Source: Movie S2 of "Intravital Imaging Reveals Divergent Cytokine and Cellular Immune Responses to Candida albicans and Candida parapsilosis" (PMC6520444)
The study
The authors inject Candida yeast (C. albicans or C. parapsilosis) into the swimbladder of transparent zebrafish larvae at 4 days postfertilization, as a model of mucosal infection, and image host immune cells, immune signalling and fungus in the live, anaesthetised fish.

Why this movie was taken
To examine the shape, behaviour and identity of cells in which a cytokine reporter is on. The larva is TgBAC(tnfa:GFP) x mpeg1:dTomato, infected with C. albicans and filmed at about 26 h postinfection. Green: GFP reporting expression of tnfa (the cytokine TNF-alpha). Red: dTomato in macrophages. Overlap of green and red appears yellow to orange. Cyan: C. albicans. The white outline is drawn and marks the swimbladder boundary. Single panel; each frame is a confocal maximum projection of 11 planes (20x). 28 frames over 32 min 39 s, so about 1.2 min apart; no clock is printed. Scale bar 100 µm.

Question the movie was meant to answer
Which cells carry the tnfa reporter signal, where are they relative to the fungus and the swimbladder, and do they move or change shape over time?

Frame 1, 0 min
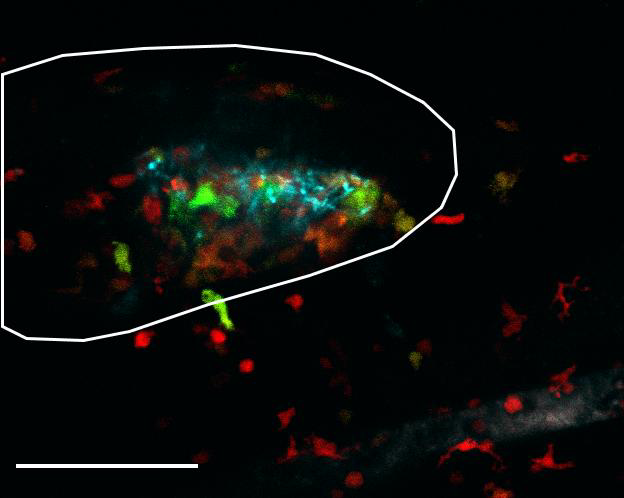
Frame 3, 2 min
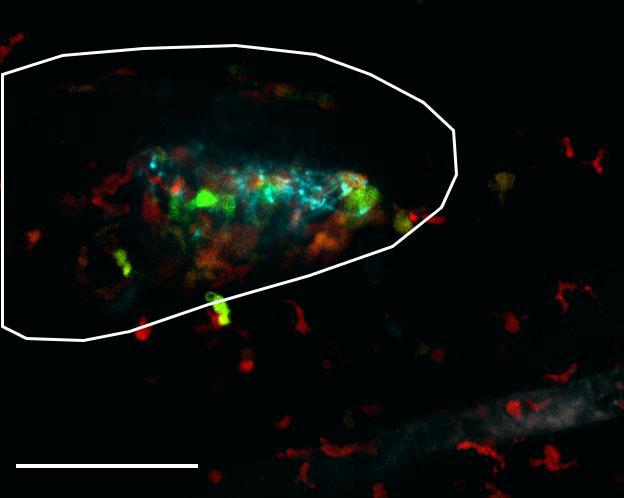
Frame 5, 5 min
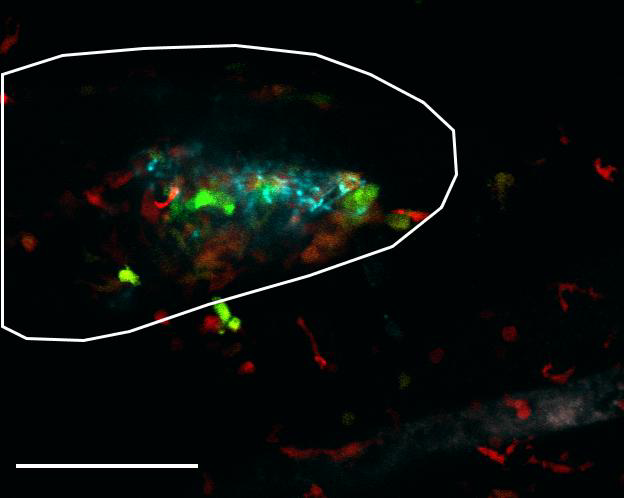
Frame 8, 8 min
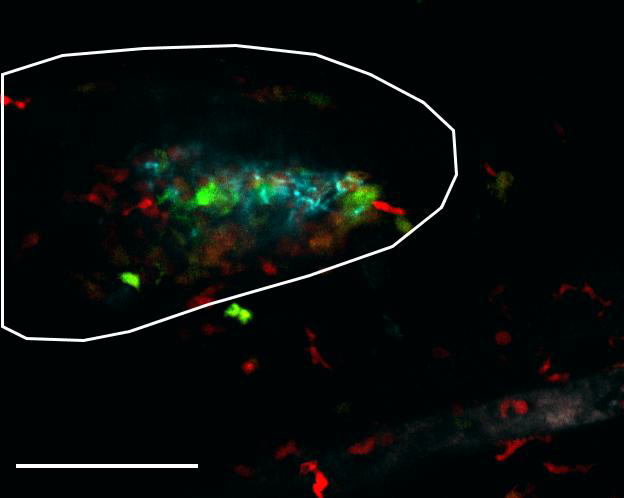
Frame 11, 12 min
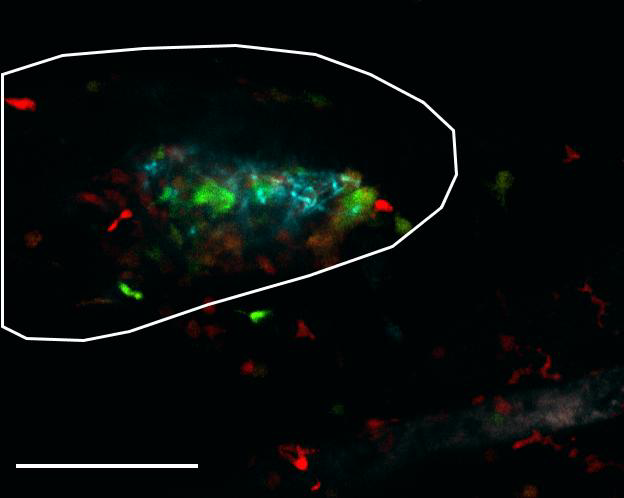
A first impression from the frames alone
A strongly tnfa-positive macrophage leaves the sac boundary and migrates outside, with pauses and bursts. Frames: the cell spans the outline at 0 min, withdraws its inner end by about 8 min, and then crawls outside, ending 75-80 µm away if it is one cell throughout. It rounds near 27 min, then moves about 13 µm within one frame interval. Knowledge: tnfa-positive macrophages are usually expected to accumulate at the infection. Inference: an activated cell could carry cytokine signalling away from the mucosa. Exit through the wall is not shown.

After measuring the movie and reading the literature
An alarm-signalling macrophage crawls off the infected sac's edge
In one infected fish, one macrophage with the TNF-alpha reporter switched on pulls off the drawn edge of the swimbladder and crawls about 75 micrometres through the tissue towards the gut, but nothing shows that it was ever inside the infected sac.

What cannot be tested comes first: this is a projection with a hand-drawn outline, so exit through the swimbladder wall is not shown, and one cell in one fish supports no general claim.

At the start a bright macrophage with the tnfa reporter on lies across the lower drawn edge of the swimbladder. Its rounded inner end is inside the line and its narrow body outside. Over six frames the inner end is pulled back and is gone from inside the line by about 6 min. The cell branches at 7 min, creeps posteriorly, and from about 20 min heads towards the gut. It rounds up, then moves along the sac. It ends about 75 µm from its origin and about 50 µm outside the line, whatever threshold is used. Speed is uneven: 1.1-1.5 µm/min for the first 7 min, about 4.9 later, with three single-interval steps of 11-14 µm. A stationary neighbour moves less than about 0.2 px, so this is not drift. The reader's description is right.

The cell nearly vanishes at frame 15. A faint patch remains in place, and a stretched shape links frames 18 and 20. Movement out of and into the imaged depth is the simplest reading; a swap is not excluded.

Location argues against exit. The transmitted-light overlay at time 0 places the cell at the ventral rim, and bright fungus is at least 28 µm away in projection. Red macrophages overlap the same line, and macrophages lie outside the sac in mock-injected fish. The motion is lively but not unique: red macrophages outside the sac have a median of 2.6 and a maximum of 6.5 µm/min, and 2 of 8 below the sac also make steps of at least 11 µm. Against plain patrolling, only 1 of those 8 moved away by more than 5 µm, while 1 approached. Of the two motile tnfa+ cells outlined, 1 of 2 moves off. Movie S1, with another reporter, shows no clear equivalent.

The source paper already features this cell as cell 6 of Fig 4F, with its shifts drawn to 16:20, and uses it to say that tnfa+ cells are motile macrophages, 5 of 7. The same group later tracked yeast-laden macrophages moving away from a Candida yolk infection. Left as new is the second half of one track. Carrying cytokine signalling elsewhere is speculation: the reporter shows expression, not secretion.

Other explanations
1. True exit through the epithelium (about 15%). For: part of the cell projects inside the line at 0 min, then is withdrawn over six frames. Against: no z data, no labelled wall, about 28 µm from fungus at the start, DIC places it at the rim.
2. Two cells joined by a false link at frames 15-19 (about 10%). For: near-total loss at frame 15, 13 µm step at 18-19, then a sudden brightening. Against: residual patch in place at frame 15, bridging shape at 19, no second bright candidate.
3. Drift or sac shrinkage (under 3%). Against: stationary tip cell fixed to about 0.2 px.
4. Bursts inflated by shape change, saturation or depth motion (contributes; not exclusive). The 24-25 step is a shift of the whole bright body and is stable to threshold.
5. Carriage of fungus out (under 3%). No cyan seen in the cell. A dark round hole at its inner end in frames 1-4 is unexplained.

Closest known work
Nearest: PMC6520444 (opened), the same cell and movie. It draws the motility to 16:20 but does not present it as departure. Left as new: only the second half of one track.
PMC7447064 (opened at passages), same laboratory: in yolk-sac infection with yeast-locked C. albicans, tracks show directed movement of yeast-carrying macrophages away from the infection, called a type of reverse migration; it states that tnfa-expressing cells are motile, and that tnfa:EGFP is occasionally seen in phagocytes with disseminated fungi far from the site. Same: Candida, macrophages leaving, motile tnfa+ cells. Differs: yolk not swimbladder, yeast-laden cells, tnfa not imaged in macrophage transgenics there.
PMC4521581 (opened at passages): tnfa+ macrophages at fin wounds are slower (0.32 µm/min) than tnfa- ones (1.09). Here one tnfa+ cell averages 4.0; tissue, sampling interval and n=1 prevent a comparison.
PMC3759345 (opened at passages): swimbladder candidiasis is largely confined to the epithelium; no macrophage exit in the passages found.
PMC4661044, PMC3413999 (listing only): neutrophil reverse migration.

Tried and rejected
Global drift: rejected with the stationary tip cell. Phase correlation on the fungal mass gave shifts up to 20 px, against that fixed cell; I read them as signal change, not drift. The gut region gave up to 4.6 px, mostly late; the small teal cell was unusable.
The first segmentation failed at frame 15; at thresholds 28, 40 and 60 the cell is missing there, and only a threshold of 20 or lower finds it.
Inside-line fraction: zero throughout in a check and zero at frame 1 in a check, against a check and the eye. The first is the line mask; the second is because the upper part lies 25 px from the seed, just beyond the 24 px limit. I use a check.
No net value was obtained for cell 5 (missing in the last frame); its speed was 2.6 µm/min.
Automatic search for red cells crossing the line found none, because the line is masked; not evidence of absence. Entry or exit by those cells is also unproved.
The 8 red tracks below the sac are short (7-18 frames), so they are a weak null for a 28-frame track.
GFP bleed-through as the source of red was not excluded from compressed RGB.

